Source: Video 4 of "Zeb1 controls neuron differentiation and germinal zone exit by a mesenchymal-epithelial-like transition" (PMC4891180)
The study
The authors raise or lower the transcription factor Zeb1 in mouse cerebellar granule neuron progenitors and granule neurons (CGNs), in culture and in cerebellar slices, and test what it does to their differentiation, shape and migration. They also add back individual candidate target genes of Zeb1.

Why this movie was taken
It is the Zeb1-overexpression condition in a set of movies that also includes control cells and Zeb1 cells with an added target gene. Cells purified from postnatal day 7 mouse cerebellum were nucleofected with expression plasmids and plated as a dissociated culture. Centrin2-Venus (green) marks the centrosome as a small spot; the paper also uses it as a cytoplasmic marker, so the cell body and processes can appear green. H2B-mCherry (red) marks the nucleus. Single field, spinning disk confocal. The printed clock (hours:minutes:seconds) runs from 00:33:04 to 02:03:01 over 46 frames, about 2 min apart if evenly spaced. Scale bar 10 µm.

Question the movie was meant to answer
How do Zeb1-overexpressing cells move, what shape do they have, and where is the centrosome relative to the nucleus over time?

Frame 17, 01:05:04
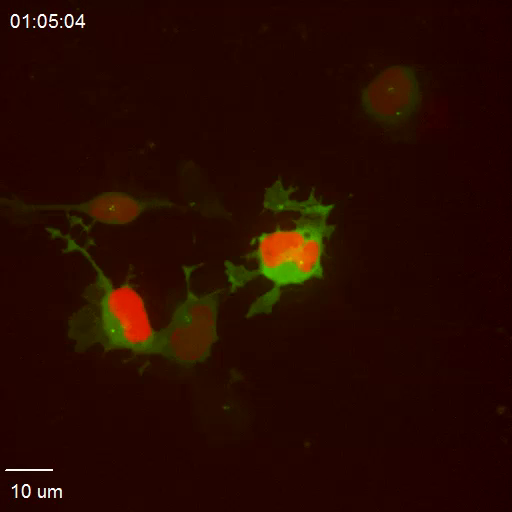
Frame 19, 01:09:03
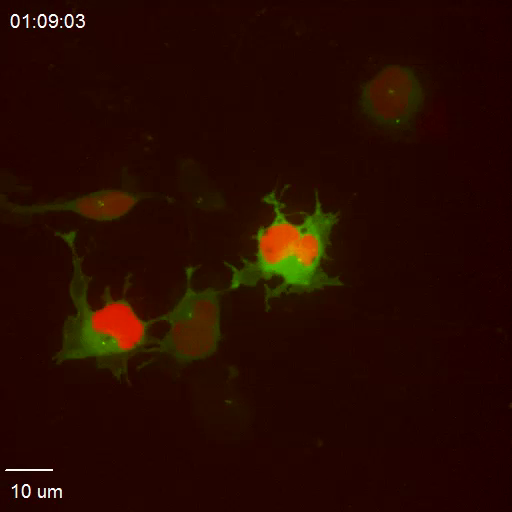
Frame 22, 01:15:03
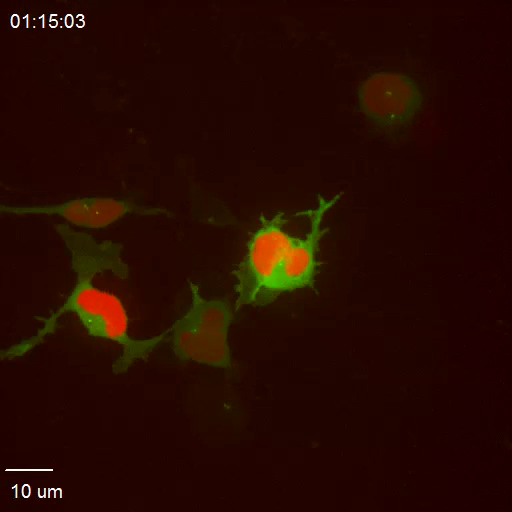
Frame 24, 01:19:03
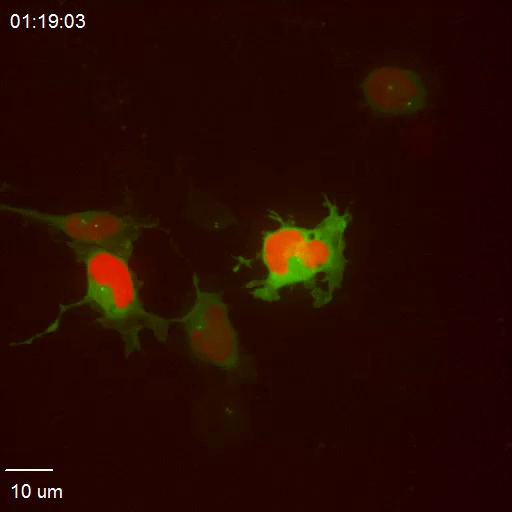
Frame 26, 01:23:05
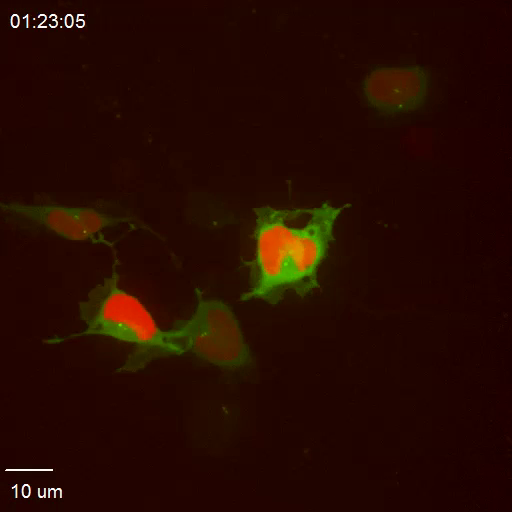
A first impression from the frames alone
Reversals driven by new protrusions without relocation of the centrosome. The main centrin spot lies on broadly the same side of the nucleus, away from the spindle cell, at 00:55, 01:19, 01:41 and 02:03, while travel flips. It therefore leads in one direction and trails in the other. At 01:37 and 01:43-01:49 sheets spread before the nucleus turns. In glial-guided migration the centrosome is known to enter the leading process first. Here protrusion and traction, not centrosome position, seem to choose direction (inference). Whether Zeb1 causes this cannot be told from one cell.

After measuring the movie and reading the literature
Cell reverses repeatedly while its centrosome stays put
In one cerebellar progenitor with extra Zeb1, filmed for 90 minutes, the cell reversed eight times; its next step matched the side with more spread membrane, while the centrosome stayed on one broad side of the nucleus and did not predict the turns.

What could not be tested comes first. Nothing here perturbs the cell, sampling is every two minutes in projection, and centrosomes in control and rescue movies could not be tracked well enough to serve as a positive control. Cause, and any role of Zeb1, are therefore untested. The measurements describe one cell.

That cell lies between a spindle-shaped neighbour and a dim lower neighbour and shuttles along the line joining them. Its nucleus reverses eight times between frames 13 and 46, covering 81 µm for about 3 µm net. Throughout, the brighter centrin spot stays on the side facing away from the spindle cell, in 34 of 34 frames. It leads outward moves and trails return moves, as the first reader said.

Two qualifications matter. The spot swings about 130 degrees within that half. And in frames 7-9, before the reader's window, it crosses from the spindle side, some eight minutes before an outward run. One relocation cannot establish a rule, but it counts against "never relocates".

Signed centrosome offset does not predict direction: no correlation at any lag tested, 12 of 26 signs correct. The balance of thin sheets does: r about 0.78 with the next step against a shuffled limit near 0.34, and 20 of 26 signs. It survives controls for position and the previous step (partial r 0.64), and new ground in the laboratory frame gives 0.72. Against this, sheets also correlate with the step just made (about 0.5) and the same interval (0.67), so any lead is at most about one frame; six moves disagree. Traction is inferred, and elastic pull from the two attached neighbours may contribute.

In the other Zeb1 centrin movie, one of two cells agrees (actin cosine 0.47, centrin -0.26) and the other does not separate the two (0.20, 0.17). One control cell also drifts with its spot often behind, so a trailing centrosome is not shown to be special to Zeb1.

The paper already describes this movie as random amoeboid movement with an unpolarised centrosome; the figures I viewed (2, 5, 7, 9) plot no centrosome or protrusion dynamics. Nuclear movement independent of centrosome position is already reported for granule cells (review), and protrusion-first turning for Dictyostelium. What remains is a measured single-cell instance and a small correction: this centrosome is persistently one-sided, merely not aligned with travel. It is real, modest, and a new case of a known kind.

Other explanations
(1) Tethered oscillation: cell stretched between spindle and lower cells, steps being elastic or contractile rebounds. For: visible bridges to both neighbours; mean reversion, position vs next step r = -0.41. Against: sheets still predict after controlling position. About 15% as main cause, about 30% as contributor. Untested: no cutting of bridges.
(2) Nuclear movement itself makes the asymmetry. For: r about 0.5 with the step just finished, 0.67 in the same interval. Against: stronger for the next step (0.78, 0.72). About 10%.
(3) The centrosome leads, but only in away-moves. For: relocation in frames 7-9, offset near 10 µm at frame 10, away-run from frame 14, about 8 min later. Against: no lagged correlation; the similar rise at frames 40-41 is followed by return; no flip precedes towards-moves. About 10%.
(4) Artefact (drift, wrong spot, focus). Drift small and removed; the second fainter spot usually lies on the same side. Under 5%.

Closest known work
Nearest opened: PMC3728923 (review), which reports Umeshima 2007 (nucleokinesis in cerebellar granule cells independent of centrosome position) and Distel 2010 (centrosome does not consistently lead in zebrafish hindbrain neurons). Same: uncoupling, same cell type. Differs: bipolar steps, not reversals of a multipolar cell. The primary papers were not opened.
PMC9179490 (opened; Dictyostelium): cites Ueda 1997, new pseudopod first, centrosome reorients within about 12 s and does not determine alignment. Same: protrusion chooses. Differs: there the centrosome follows; here it does not flip across 8 reversals.
PMC2766073 (passages opened; zebrafish granule cells): without Cadherin-2, leading-edge site and centrosome position are randomised. Differs: adhesion mutant, no sheet-step test.
PMC4289176, PMC5331215 (abstracts only): standard two-stroke model.
Left as new: a measured single-cell instance in a Zeb1-high progenitor with a persistently one-sided centrosome.

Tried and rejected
Global drift registration gave low scores and was dropped for a single-debris track. Automatic spot picks failed in frames 10-12, 20, 28, 40, 41 and were replaced. Centrosome offset at lags -4 to +4, and its change, do not predict steps. Retraction asymmetry is weak (r -0.28 and -0.36, near the null limit). A leading-centrosome positive control was sought and not obtained: control cells gave cosines near zero (0.01 to 0.20; -0.06 to -0.16) with two competing spots or dubious picks, and the rescue picker jumped to neighbours' spots. Hence no Zeb1-versus-control claim. Video 2 used body centroid, not a nuclear marker, and has at least one doubtful spot pick.

